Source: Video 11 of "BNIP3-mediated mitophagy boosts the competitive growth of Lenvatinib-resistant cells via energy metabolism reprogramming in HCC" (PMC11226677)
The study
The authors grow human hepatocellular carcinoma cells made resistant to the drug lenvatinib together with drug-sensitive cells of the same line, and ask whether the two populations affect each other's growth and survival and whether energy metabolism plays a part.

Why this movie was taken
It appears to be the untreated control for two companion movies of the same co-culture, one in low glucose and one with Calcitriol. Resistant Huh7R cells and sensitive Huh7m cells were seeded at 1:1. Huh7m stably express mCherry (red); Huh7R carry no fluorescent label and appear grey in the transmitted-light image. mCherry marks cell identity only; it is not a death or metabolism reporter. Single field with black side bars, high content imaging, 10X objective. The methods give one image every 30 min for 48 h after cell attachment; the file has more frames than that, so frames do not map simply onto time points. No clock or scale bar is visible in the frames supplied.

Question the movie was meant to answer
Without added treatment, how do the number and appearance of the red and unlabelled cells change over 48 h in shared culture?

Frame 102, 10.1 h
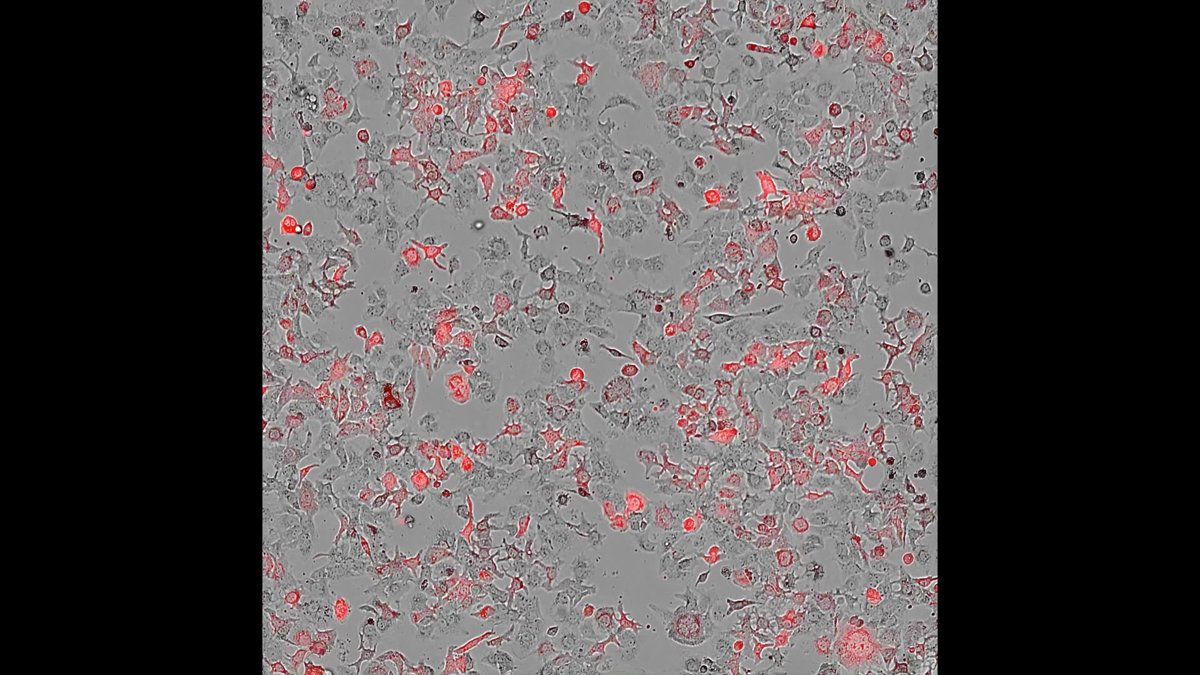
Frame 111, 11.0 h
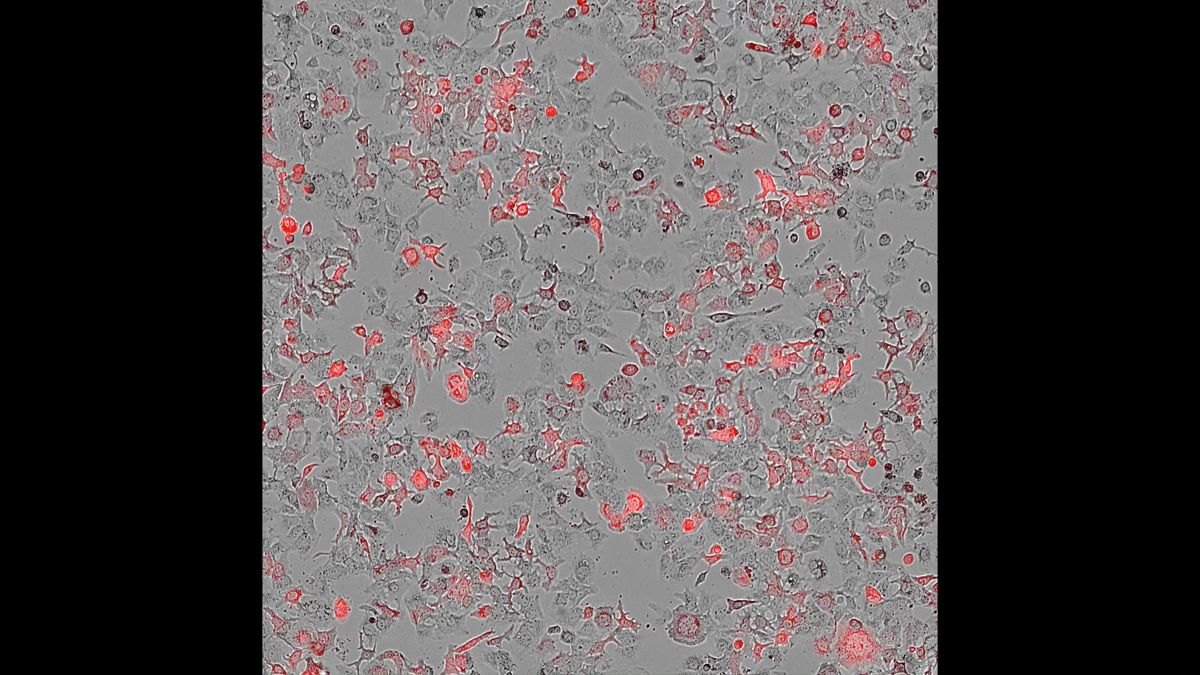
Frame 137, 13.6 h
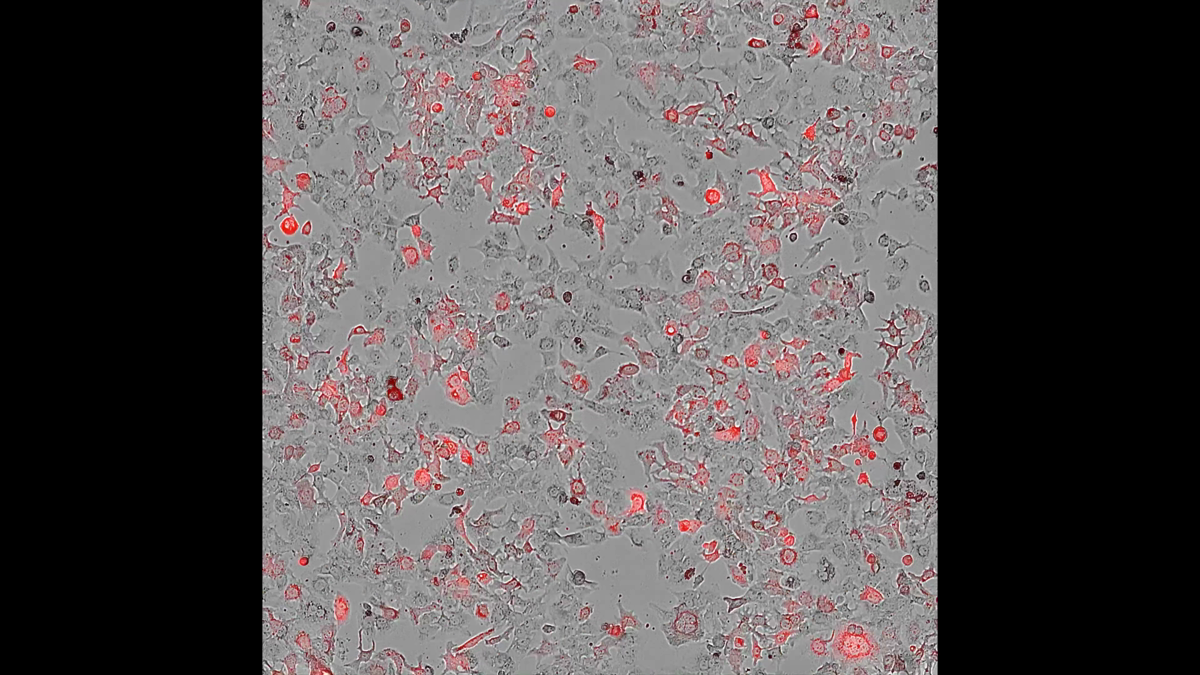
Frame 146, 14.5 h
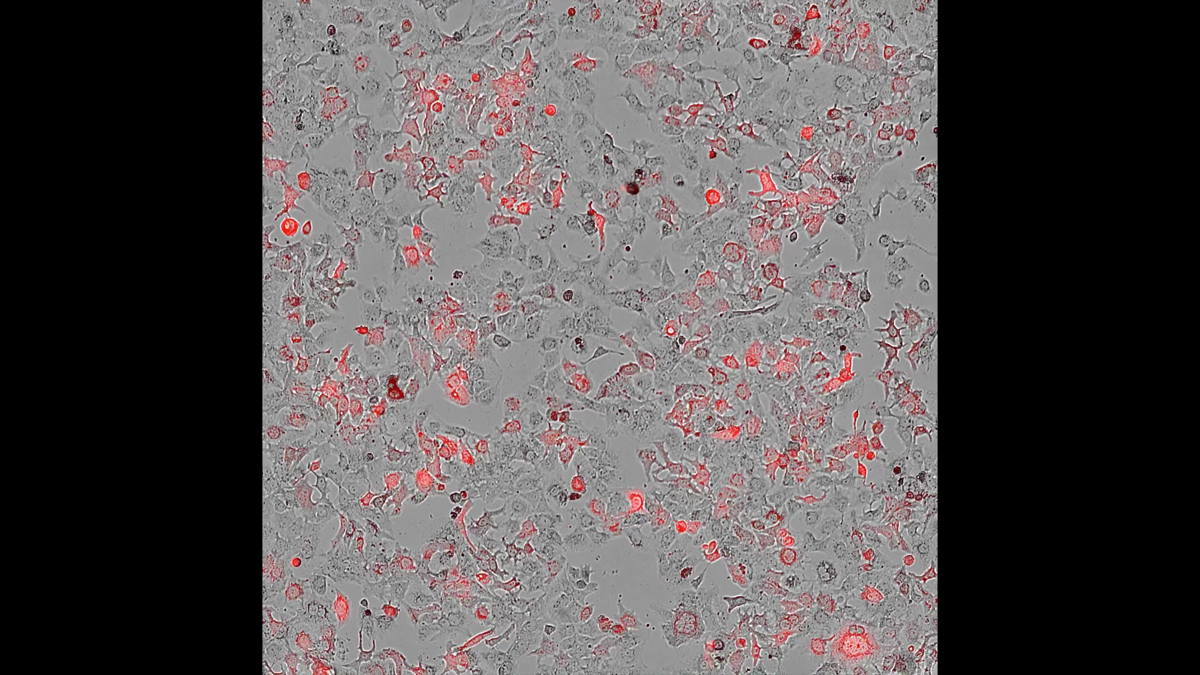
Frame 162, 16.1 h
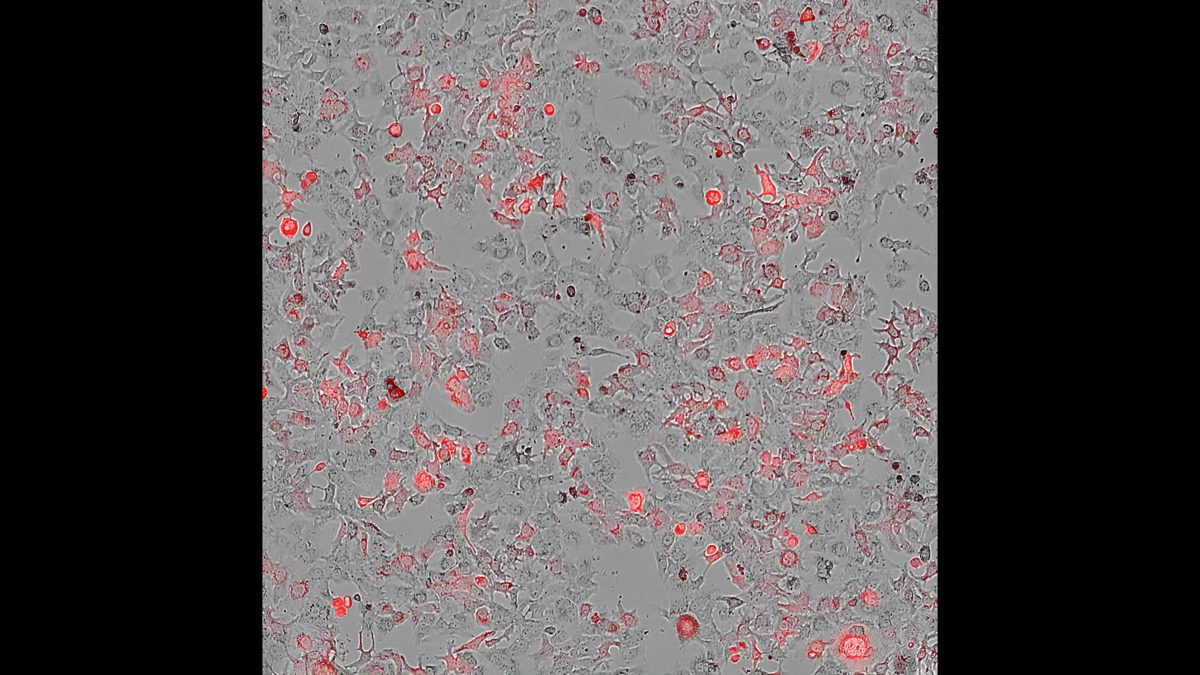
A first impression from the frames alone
Unlabelled cells may close the layer largely by becoming very broad and flat, rather than only by increasing in number. Seen: early unlabelled cells are small and angular. After the interruption, several smooth, low-relief unlabelled territories, each with one visible nucleus and nucleolus, appear much wider than the starting cells and keep their places to the end. Established: proliferating epithelial cells usually get smaller as they crowd, while senescent, polyploid or drug-adapted cells are often large and flat. Inference: part of the apparent Huh7R space gain could be hypertrophic spreading. If so, area would overstate their growth, and flat Huh7m cover would not mean that Huh7m lost in number.

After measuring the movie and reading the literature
Grey liver cancer cells spread as layer closes
A few unlabelled cells do become very broad and thin as the layer fills in, but cultures of each cell type alone also flatten, the red cells broaden too, and a break in the filming exaggerates the change, so the movie does not show that resistant cells win space mainly by enlarging.

The decisive test, nuclei per area over 48 h, could not be run: late nuclei are too faint. What follows is narrower than the first reader's claim.

Broad, flat unlabelled cells exist. I identified 2 by eye at frame 477, one about 45 x 45 px around a single visible nucleus, against 15-20 px for compact early cells. They are picked extremes, and many small cells remain. In 0 of 3 windows did such a territory keep its outline from frame 223 to 477.

The abrupt change is partly an artefact. Successive images correlate at 0.64 or more except at frames 213->218, where correlation is 0.17, red jumps and contrast falls. An unknown time is missing. Still, thin lamellae already fill gaps at frame 213, and covered area rises 0.62 to 0.85 between frames 3 and 213, while my rough counts of unlabelled cells in 6 windows are about level (100 to 91, +/-30 %). Some of the closure up to 21 h is therefore spreading; the share is uncertain.

For 48 h, 'largely' is not supported. The paper plots CCHuh7R at x2.25 and CCHuh7m at x0.85, about x1.5 in total if seeded 1:1, for about x1.6 in area. If those counts are right, number explains nearly all the net gain. The two counts disagree near 24 h, across the break.

The worry that area overstates Huh7R growth also meets contrary data. The red share of covered area does not fall (0.34 to 0.36), whereas flow cytometry, which ignores area, gives 71.5 % unlabelled cells. At face value area would understate their gain, though the red display jump weakens the comparison.

Flattening is not peculiar to competition. It occurs in 5 of 5 other movies, including Huh7R, Huh7 and Huh7m alone, and red cells broaden too. Layers with Huh7R look flattest, but starting coverage differed. Grey does not prove Huh7R: in pure Huh7m only 34 % of covered area is strongly red at the start and 18 % just after the break.

The best explanation is ordinary spreading plus division in both lines. Specific enlargement of drug-adapted cells is untested. The source text and opened figures do not discuss cell area; the supplementary image pages were not opened. MDCK work with labelled nuclei already separates area from number, and there losers spread more. A nuclear stain at 0, 21, 24 and 48 h, in equal-density single and mixed cultures, would settle it.

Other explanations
1. Enlargement specific to drug-adapted Huh7R (hypertrophy, senescence, polyploidy). For: layers with Huh7R look flattest. Against: small cells persist, Huh7 and Huh7m spread too, red share of area does not fall, the paper plots faster Huh7R growth. No DNA content or SA-beta-gal. About 8 %.
2. Mostly number growth, with flatness largely optical. For: break in correlation and relief, the paper's x2.25 and flow proportions. Against: lamellae before the break and level eye counts to f213. About 19 % as the main cause; a contributor in any case.
3. Co-culture-specific spreading of winners into freed space. Against: Huh7R alone closes gaps with the same flat look. About 3 %.

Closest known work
Nearest opened: PMC8137148 (passages), MDCK competition with nuclear labels; cell area measured in pure and mixed cultures before confluence; pure Scribble-depleted LOSERS spread markedly more than wild type, less in mixtures. Same: area per cell has to be separated from number. Differs: other cells, and there the loser spreads more. Left as new: only that unlabelled cells in a lenvatinib-resistant Huh7 co-culture flatten, an ordinary behaviour.
PMC9496645 (opened, passages): Huh7 lenvatinib-resistant line with a morphology panel; the passages returned do not describe flattening.
PMC4487325, PMC5877585 (openings only): confluence as a growth measure.
PMC3424640 (opening only): enlarged flat shape as a senescence feature, fibroblasts.
PMC8412368 (opening only): sorafenib-resistant Huh7, morphology examined; result not read.

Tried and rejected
A first coverage threshold gave 0.84 at frame 3, plainly counting halos; replaced by an outline checked on the picture. That one fails after the break, so post-break coverage of the main movie is not used. Automatic single-cell segmentation at frame 3 failed (19 objects). Nuclear counts at frame 477 abandoned: nuclei too faint. Flattening unique to co-culture: rejected by the single cultures. A fall in relief after the break is not universal: Huh7R alone went 8.3->9.2.

